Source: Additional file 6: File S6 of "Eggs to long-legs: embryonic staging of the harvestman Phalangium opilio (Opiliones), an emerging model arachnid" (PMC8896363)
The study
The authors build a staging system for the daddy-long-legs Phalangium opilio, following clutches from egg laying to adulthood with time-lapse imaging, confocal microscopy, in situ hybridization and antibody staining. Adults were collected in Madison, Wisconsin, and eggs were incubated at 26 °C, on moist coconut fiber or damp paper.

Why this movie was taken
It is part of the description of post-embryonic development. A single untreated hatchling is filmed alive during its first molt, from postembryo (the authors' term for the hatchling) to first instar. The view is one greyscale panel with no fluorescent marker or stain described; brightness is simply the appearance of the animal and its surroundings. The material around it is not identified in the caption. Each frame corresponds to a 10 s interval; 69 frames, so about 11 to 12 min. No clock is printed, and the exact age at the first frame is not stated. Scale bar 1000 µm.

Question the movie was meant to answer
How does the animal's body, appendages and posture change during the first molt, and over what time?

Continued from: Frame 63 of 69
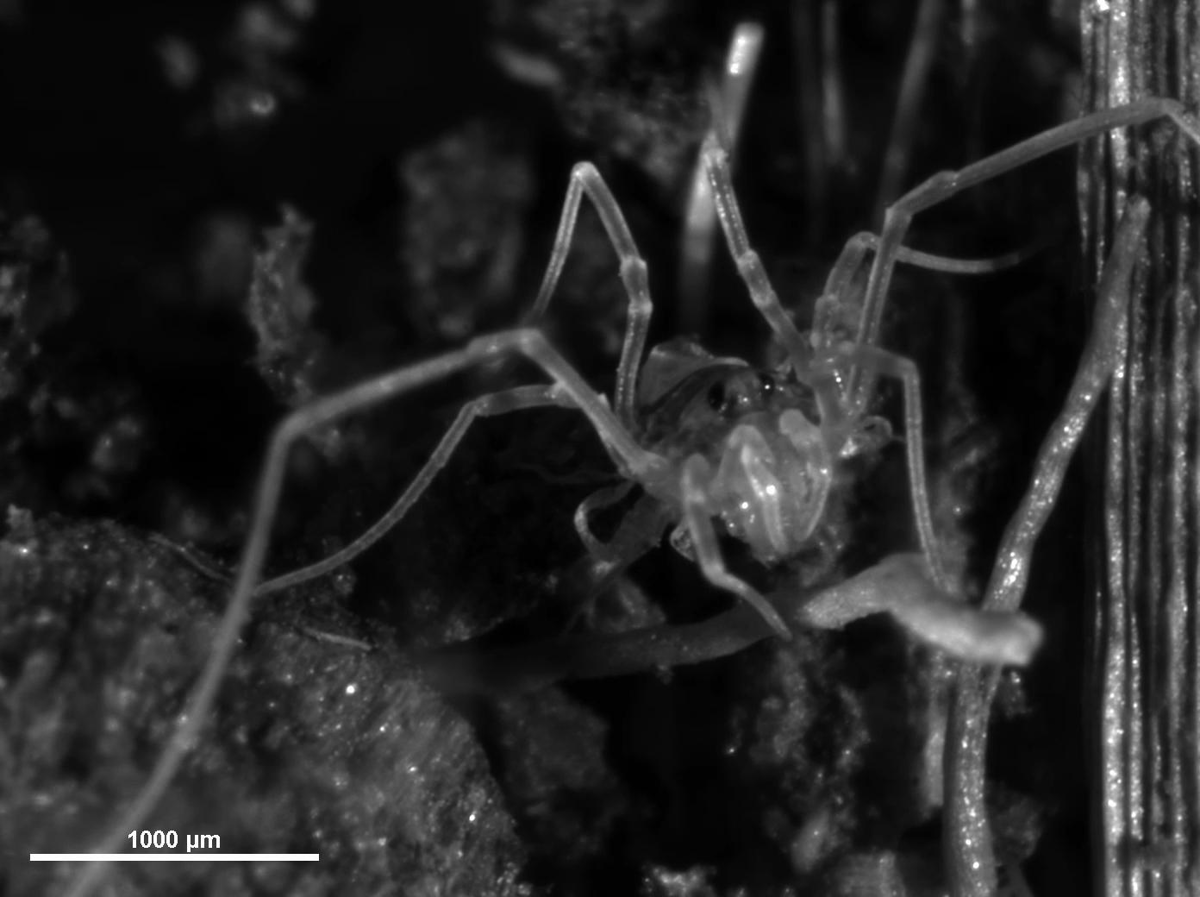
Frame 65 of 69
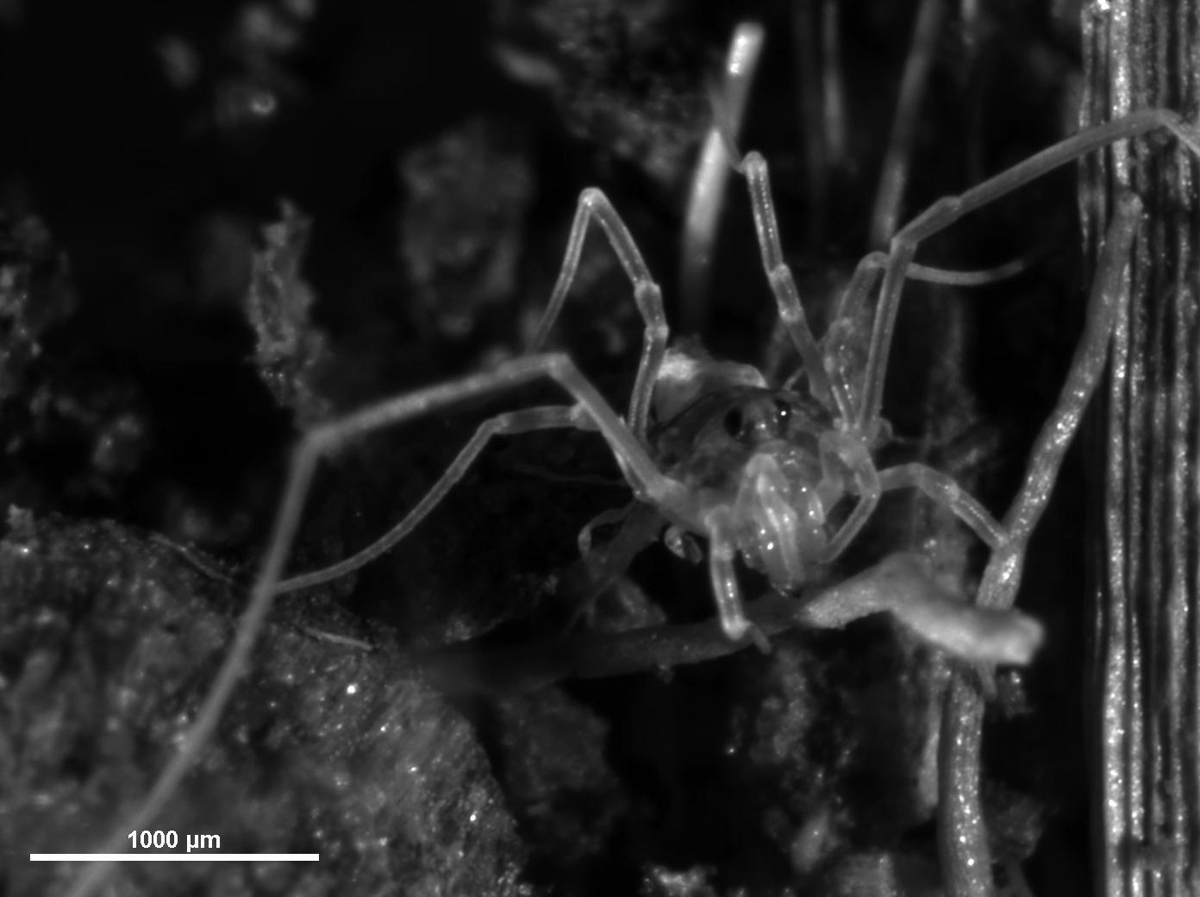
The hatchling is now stepping with its new limbs and carrying its body over them. Within the first 10 s a leg on the side opposite the forward-swung leg II leaves its downward hold, blurring as it swings. By the next 10 s it has reached sideways to a nearby fibre, perhaps a new foothold. The body then shifts forward and sideways by roughly 0.1 mm in total, mostly after the swing begins.

On the side of the forward-swung leg II, leg bases and knees travel with the body while the far stretch of that leg barely moves, so it may act as a stance limb. Its joints seem to bend without the leg buckling, suggesting useful stiffness, though full hardening cannot be seen.

A shorter front limb on this side, probably leg I, draws its end in, and on the other side a small appendage beside the chelicerae, probably a pedipalp, shows a clear elbow. A loop of shed sheath beneath the animal sinks by about 0.07 mm as the body sinks, while a smaller sheath nearby hardly moves. The body is therefore still pushing on or holding part of the exuvia.

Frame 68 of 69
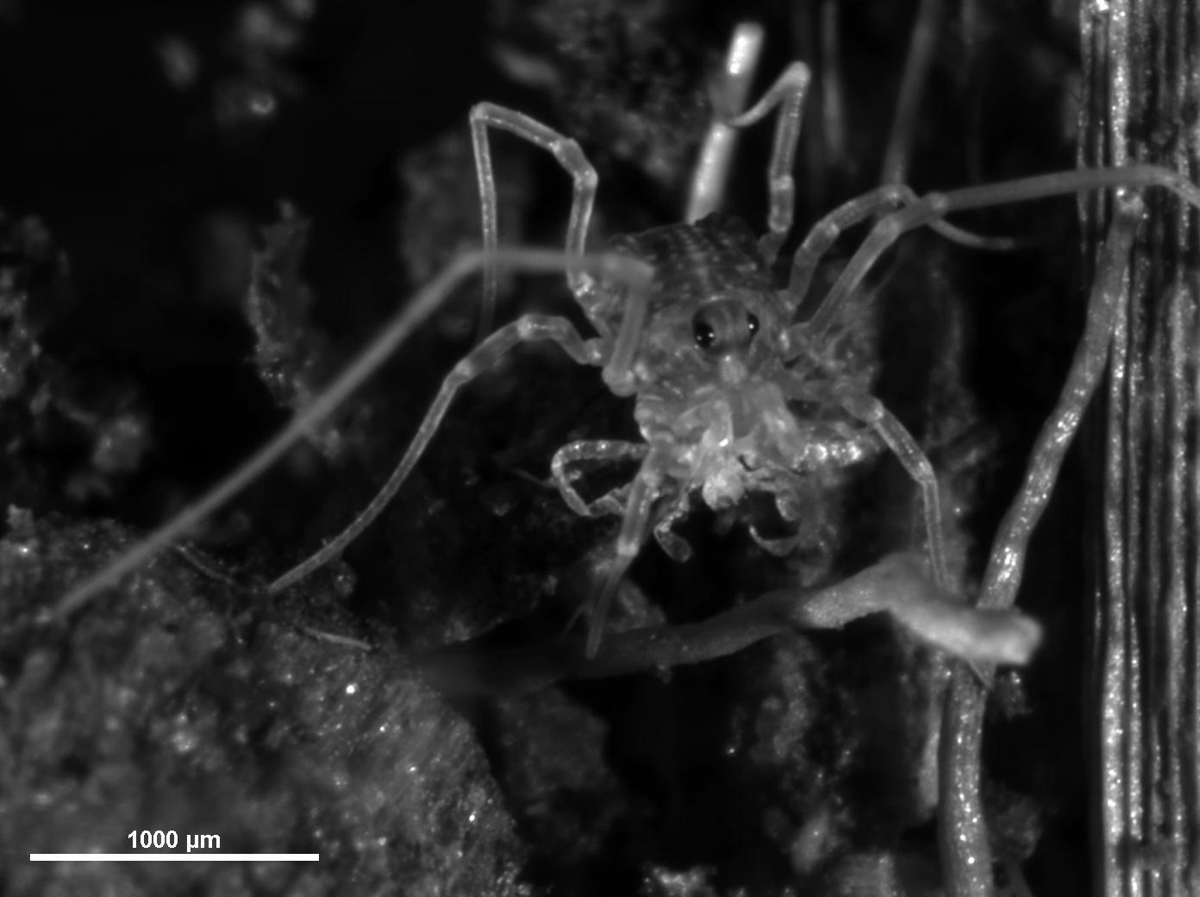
The hatchling is now lifting its body on its new legs. For about 20 s it stays low and almost still. Within the last 10 s it rises and pulls back by roughly 0.3 mm, bringing the paired eyes on their shared mound (the ocularium) and the banded opisthosoma into view.

Several feet stay in nearly the same places while the leg bases and knees move, so planted legs are probably raising the trunk. At least one front leg has stepped to a lower hold, and the forward-swung leg II has drawn back along its whole length. This supports the earlier idea that the new cuticle is stiff enough for muscle and hemolymph pressure to carry load, though complete hardening is not shown.

The lift exposes crumpled, curled shed skin just below and in front of the mouthparts. Its large sheath loop rises with the body, returning to within about 0.06 mm of where it lay before the animal righted itself. The hatchling may therefore be holding or dragging the exuvia, or it may have been pressing the skin down and the skin has sprung back as the body lifted.

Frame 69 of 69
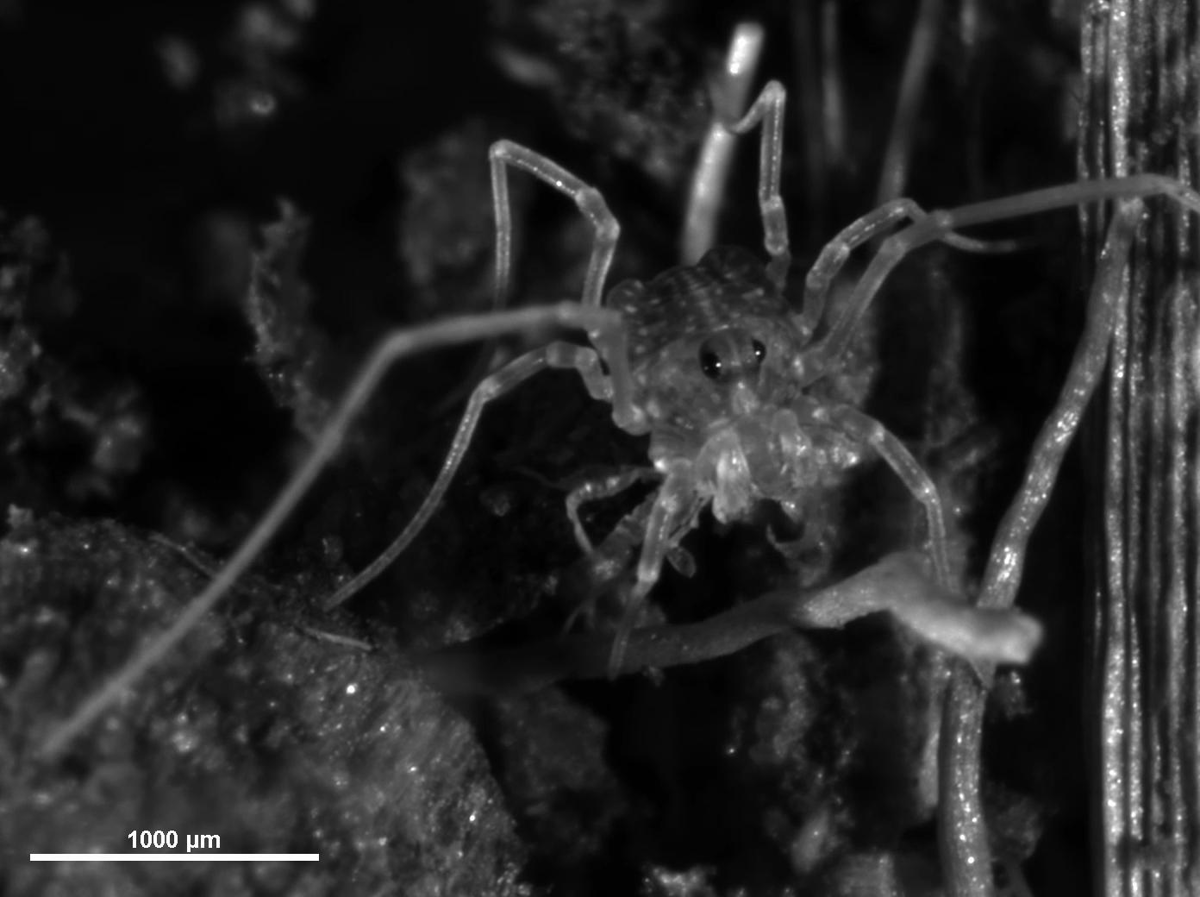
The hatchling now settles partway back down on its new legs instead of rising further. Within 10 s its eyes and prosoma sink by roughly 0.1 mm, so the last lift was probably one stroke of a rocking or bobbing movement. One front foot and the far-reaching leg of the opposite side stay nearly in place while their joints yield. On the other side, one foot slides or steps inward by about 0.2 mm and the long leg II lowers its knee. Muscles and hemolymph pressure can therefore probably control load at the joints, though hardening itself remains unseen.

The chelicerae seem to separate more clearly, one hanging and the other drawn up. The shed-sheath loop beside them sinks with the body by a similar distance, about 0.1 mm, while a curl on the far side of the skin stays put. The exuvia is thus being pushed, held or dragged at one side, and whether it is still attached cannot be seen.

The filmed molt ends with a first instar on spread, working legs, about 11 min after the first heave and roughly 3 min after releasing its gathered limbs.

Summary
The hatchling sheds a cuticle that cannot grow with it. In arachnids generally, the epidermis first makes a folded new cuticle under the detached old one; apolysis was therefore probably complete before filming. After about 20 s of stillness, the body heaves forward out of the old skin (0.3–1.5 min). The legs emerge as soft loops by 3 min, then open into jointed hairpins by about 4 min. From 4 to 8 min the animal rocks against the fixed exuvia while its legs slide, bow and straighten repeatedly, their far ends gathered near the mouthparts. Muscle and hemolymph pressure probably drive this, though neither is seen. The shorter legs leave the gathering point first and the longest last (7.7–8.3 min). The animal then hangs nearly still for about 1.7 min, rights itself within 10 s at about 10 min, and swings its legs, steps and lifts its body until 11.3 min. In this last phase part of the exuvia still moves with the body, so the hatchling is pushing, holding or dragging it. The last frame falls about 11 min after the first heave.

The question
The movie answers this partly: clearly for posture and legs, less so for body shape. A low stance on short legs (frame 1) becomes a reared body with looped legs (frames 10–26), then struts with gathered ends (frame 40), hanging free legs (frames 51–60) and a stance on long, working legs (frames 62–69). Leg extraction takes about 8 min and recovery of stance about 10 min. One leg II traces just over 3 mm at frame 63 before leaving the view, against about 1.7 mm along a long leg at frame 1, though viewing angle contributes. Rearing and tilting prevent reliable trunk measurement. The cuticle split, final separation and hardening are not resolved, and this is one animal.

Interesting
1. The mouthparts may grip and pay out the legs, as reported in other harvestmen: far ends converge beside paired bright structures (frames 40–47) and release there (frames 48–50). Moderately sure; clinging tips or sheaths remain possible. Close-up, high-speed side views, or immobilising the chelicerae and pedipalps, would test it.

2. The pause at frames 51–61 may let the cuticle stiffen before it bears load. I am fairly sure of the pause, during which only a few legs and the mouthpart lobes creep, but unsure of its purpose; fatigue or pressure recovery could also explain it. Measuring leg bending stiffness before and after, or comparing pause lengths when tanning is inhibited, would help separate these.

3. The leg II difference suggests that much new leg is packed folded inside the old sheath and unfolds without cell growth in these minutes. Moderately sure of the lengthening, less so of its basis: folding and stretching would look alike. Confocal imaging of cuticle and nuclei just before and after ecdysis, with three-dimensional segment measurements, could distinguish them.

